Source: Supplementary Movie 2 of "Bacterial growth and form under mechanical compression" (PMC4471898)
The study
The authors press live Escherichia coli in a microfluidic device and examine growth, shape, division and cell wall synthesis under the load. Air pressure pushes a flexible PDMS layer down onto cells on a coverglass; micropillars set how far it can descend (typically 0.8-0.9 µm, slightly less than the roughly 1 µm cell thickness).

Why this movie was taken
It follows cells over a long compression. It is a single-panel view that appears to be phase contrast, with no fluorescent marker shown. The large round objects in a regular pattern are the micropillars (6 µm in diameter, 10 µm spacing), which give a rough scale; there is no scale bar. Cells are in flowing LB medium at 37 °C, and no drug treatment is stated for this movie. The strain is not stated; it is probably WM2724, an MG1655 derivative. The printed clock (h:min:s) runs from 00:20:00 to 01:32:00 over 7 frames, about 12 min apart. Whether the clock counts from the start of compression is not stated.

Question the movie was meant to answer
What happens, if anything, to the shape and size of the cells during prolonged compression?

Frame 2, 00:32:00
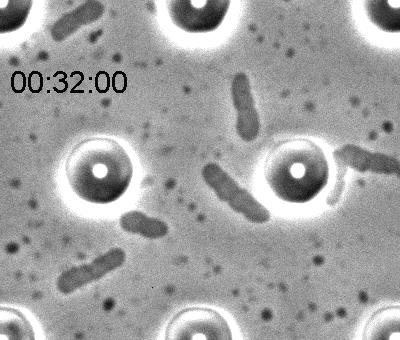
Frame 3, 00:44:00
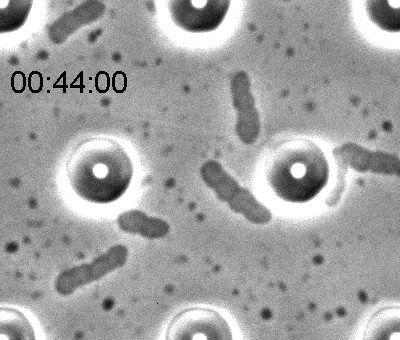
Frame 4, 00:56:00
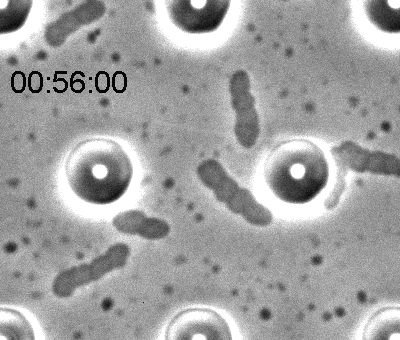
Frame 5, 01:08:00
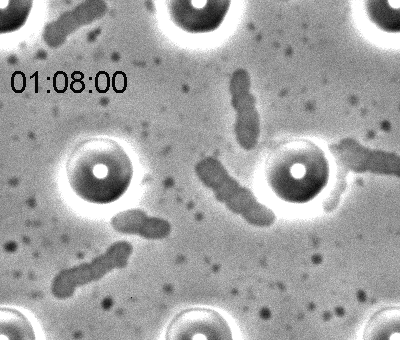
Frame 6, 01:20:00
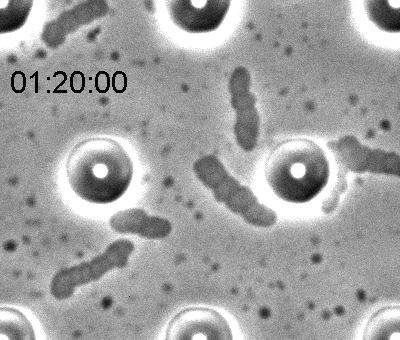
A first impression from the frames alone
Repeated notches divide compressed rods into lobes that all widen, notches included, without constricting. Seen: straight rods at 00:20 become scalloped, with notches near midcell and near one third, a quarter or three quarters. The notches keep their relative places as the rods lengthen, and the central mid notch widens (about 1.4 to almost 2 µm) instead of closing. Known: midcell and quarter positions are the present and next division sites in E. coli, and septal wall is made there. Inference: several sites along one rod may hold stiffer or differently made wall (stalled division sites, or inert rings) while the wall between them spreads. This would make flattening a way to reveal a wall pattern hidden in a normal rod. A purely mechanical buckling or yielding pattern, or bulging over nucleoids, could look similar.

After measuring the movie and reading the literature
Notches in squeezed bacteria are probably division junctions
Notches appear and widen along three flattened E. coli rods, mostly near where the cells would divide; in similar rods in the same paper a wall stain shows cross-walls at such notches, so each rod is probably a row of dividing or divided cells, though this movie has no stain to prove it.

What cannot be tested comes first: this movie has no stain for wall, DNA or FtsZ, and no daughters come apart by its end, so what the notches are is an inference from other cells in the same paper.

The notches themselves are real. In 3 of 3 rods the narrowest point near midcell widens between 00:20 and 01:32, and so do the lobes beside it. In the central rod it goes from about 1.3 to 1.9 um while staying at 0.49-0.51 of the length in 7 of 7 frames. The upright rod keeps its mid notch in 7 of 7 frames. The lower-left rod is less tidy: its minimum shifts away from the middle in the last two frames. A notch near 0.3 joins the mid one in the central and upright rods. The rods were not all straight at the start: all three already had a mid notch at 00:20, and Movie 1, the same field, shows the lower-left rod waisted around the moment of compression.

Dark bands cross the rods. They coincide with notches in 16 of 19 notch-frames in the central rod (8.6 expected) and 11 of 12 in the upright (3.9), but only 12 of 20 in the lower-left (9.7), which is chance. Bands are also present at 3 minutes, so they could be gaps between nucleoids.

The paper supplies the best evidence. In 3 of 3 scalloped chains with wall stain, cross-walls lie at the notches by eye, and in Figure S2 they lengthen as the chain widens. The text reports new septa and separate compartments, and elsewhere ruffled outlines with bulges, without joining the two. Movie 3's chain and both Movie 4 discs are notched before they separate.

Some measurements went against me. In Movie 3, GFP was no dimmer at notches than elsewhere in frames 1-5; it followed the phase pattern clearly only in frames 7-8, once gaps were open. The noise makes the early test weak, but it does not support closed septa there. Growth was also slow, about 0.7-0.8 area doubling in 72 minutes.

I therefore keep a narrower claim: for these three rods, the mid and third-position notches are probably division junctions, with septa forming or closed, at about 75%. Small one-sided scallops may be local bulges or defects. Stiffer or inert rings are neither shown nor needed. Squeezed cells without FtsZ would decide it; Methods name such a strain, but no figure is labelled with it. The finding is ordinary and visible in the source paper.

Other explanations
1) Division sites not yet septated, or stalled, with wall that spreads less (the first reader's idea): positions fit; completion is not shown in this movie, and FtsZ bands do occur in the end lobes of the Fig 3A rod. Against stalling: division proceeds in the paper (29 +/- 9 min) and in Movies 3 and 4. About 12% as the main cause, with no evidence seen for stiffer rings.
2) Bulging over nucleoids: bands at 3 min before quarter notches could be gaps between nucleoids, which share the septal positions. No DNA stain here. About 6% as sole cause.
3) Buckling, yielding or wall defects: the paper shows blebs and lysis (Fig S7); fits one-sided scallops and the lower-left rod's shifting notches; does not predict mid then third-position order. About 6%.
4) Drift, halo or threshold artefact: notches persist at two thresholds, in three rods and other movies. Under 1% for the outline; halo could contribute to the bands.

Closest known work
Nearest: PMC4471898 (source, opened): same device, scalloped chains with septa; left over is only the explicit link between ruffles and junctions, and the width measurement of three rods. PMC4601790 (opened, passages): reports that Mannik et al.'s E. coli in thin channels become wide, flat and irregular yet divide into surprisingly equal volumes; the paper models Min oscillation, and the passages read do not describe rows of notches. PMC9519445 (abstract opening only): septal wall and division-site shape in E. coli; the opening mentions no compression. Mannik's originals were not found in 2 targeted searches.

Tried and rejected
Threshold 112 cut the cells; widths discarded. GFP dips at Movie 3 notches: not above random in frames 1-5, and the dip-matching version was useless because chance was 0.93-1.00; my earlier statement that dark GFP lines mark septa is withdrawn as measured evidence and kept only as an impression by eye. Pooled p value not used, as frames are repeats. Dark bands as proof of septa rejected (present at 3 min). Crop of two further cells was not counted: one lies beside a pillar, one at the frame edge. WGA-to-notch match was judged by eye, not measured.

